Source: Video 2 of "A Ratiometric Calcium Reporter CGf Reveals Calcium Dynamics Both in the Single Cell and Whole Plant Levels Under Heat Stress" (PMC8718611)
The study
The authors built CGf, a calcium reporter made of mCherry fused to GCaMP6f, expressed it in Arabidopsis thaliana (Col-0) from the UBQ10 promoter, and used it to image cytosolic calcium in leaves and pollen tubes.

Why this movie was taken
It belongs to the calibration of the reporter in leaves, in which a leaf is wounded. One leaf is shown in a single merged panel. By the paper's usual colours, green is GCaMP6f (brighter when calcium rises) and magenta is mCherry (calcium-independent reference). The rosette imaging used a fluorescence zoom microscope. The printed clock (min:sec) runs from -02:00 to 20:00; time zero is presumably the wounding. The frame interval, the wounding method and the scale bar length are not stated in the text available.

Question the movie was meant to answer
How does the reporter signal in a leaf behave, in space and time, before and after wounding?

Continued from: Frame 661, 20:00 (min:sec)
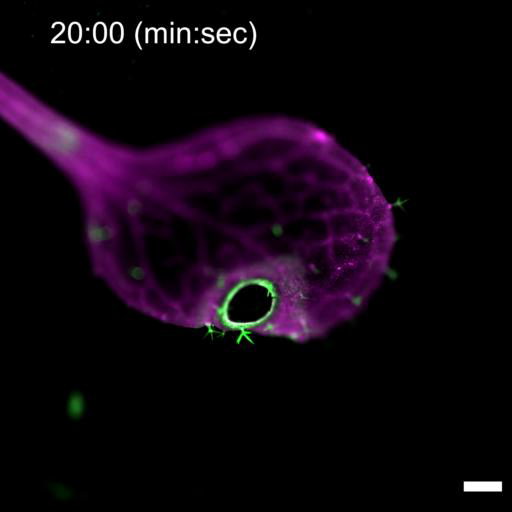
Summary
Plant cells keep cytosolic calcium low by pumping it into the vacuole and cell wall, so opening channels gives a fast signal that pumps then erase. Here GCaMP6f reported calcium, while its fused partner mCherry marked where reporter was present. The leaf rested from -02:00 to -00:04 and was apparently wounded at 00:00, where glare hid the injury. By 00:04, calcium had risen along the midvein and a side vein of the wounded half; by 00:20 it had filled veins of both halves, the petiole and mesophyll between central veins. Xylem flow carrying amino acids to GLR channels is a plausible carrier, supported by other work (PMC9586480), but was not seen. Central mesophyll cleared by about 01:50, whereas the basal margin rose last, peaked near 03:30 and cleared by about 08:30. The midvein kept a weak tail until then; the petiole settled from about 07:20 at roughly twice its earlier signal. Injured tissue stayed confined but slowly dimmed. The blade drew toward the petiole until about 07:00, then crept, and reversed near 16:30. From 16:40, a slow calcium signal moved along the petiole toward the blade.

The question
The movie answers this partly. It clearly shows low, steady GCaMP6f before wounding (-02:00 to -00:04), a vein-guided rise (00:04), spread to mesophyll and petiole (by 00:20), a late basal response (half-risen near 01:15), and recovery (to about 08:30), while mCherry did not rise with the wave. Calcium therefore explains the response better than reporter amount or focus. It is unclear at the wound: glare hides 00:00, and the lasting signal could be a calcium leak or autofluorescence, with mCherry reduced just outside the hole's edge. Readout faults, mainly 08:40 to 16:52, make some views unusable. One leaf in a merged panel gives no calibrated calcium or repeatability, and the movie ends before the petiole signal reaches the blade.

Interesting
1. The petiole's late signal advanced some fifteen to twenty times more slowly than the first wave down the same petiole, and in the opposite direction (16:40 to 20:00). I am fairly confident it is a calcium wave, because it leaves a fading wake and mCherry does not follow it. Its cause is open: cell-to-cell relay, a diffusing stimulus or a delayed response from the rosette. The blade's movement reversed at nearly the same time, which may be coincidence. Longer recordings, unwounded controls, a calcium-insensitive GFP line and *glr* mutants would test this.

2. Veins rose first and the basal margin last, over a minute later, and the midvein faded early but kept a weak tail longer than central mesophyll. I am confident of the order, less so of the cause: slow spread of a stimulus, continued weak stimulation or slower calcium removal. Cell-type-specific reporters, calcium-pump mutants and glutamate imaging could separate these.

3. Injured tissue kept a sharp-edged zone for twenty minutes without visibly recruiting neighbours, while its inner arc lost about half its GCaMP6f signal after 02:52. I am fairly confident it was confined, but reduced mCherry by the hole and signal from dead walls suggest part is autofluorescence, and fading could be bleaching or defocus. Viability dye, wounded reporter-free leaves and calcium chelation would show whether surviving cells leak calcium.

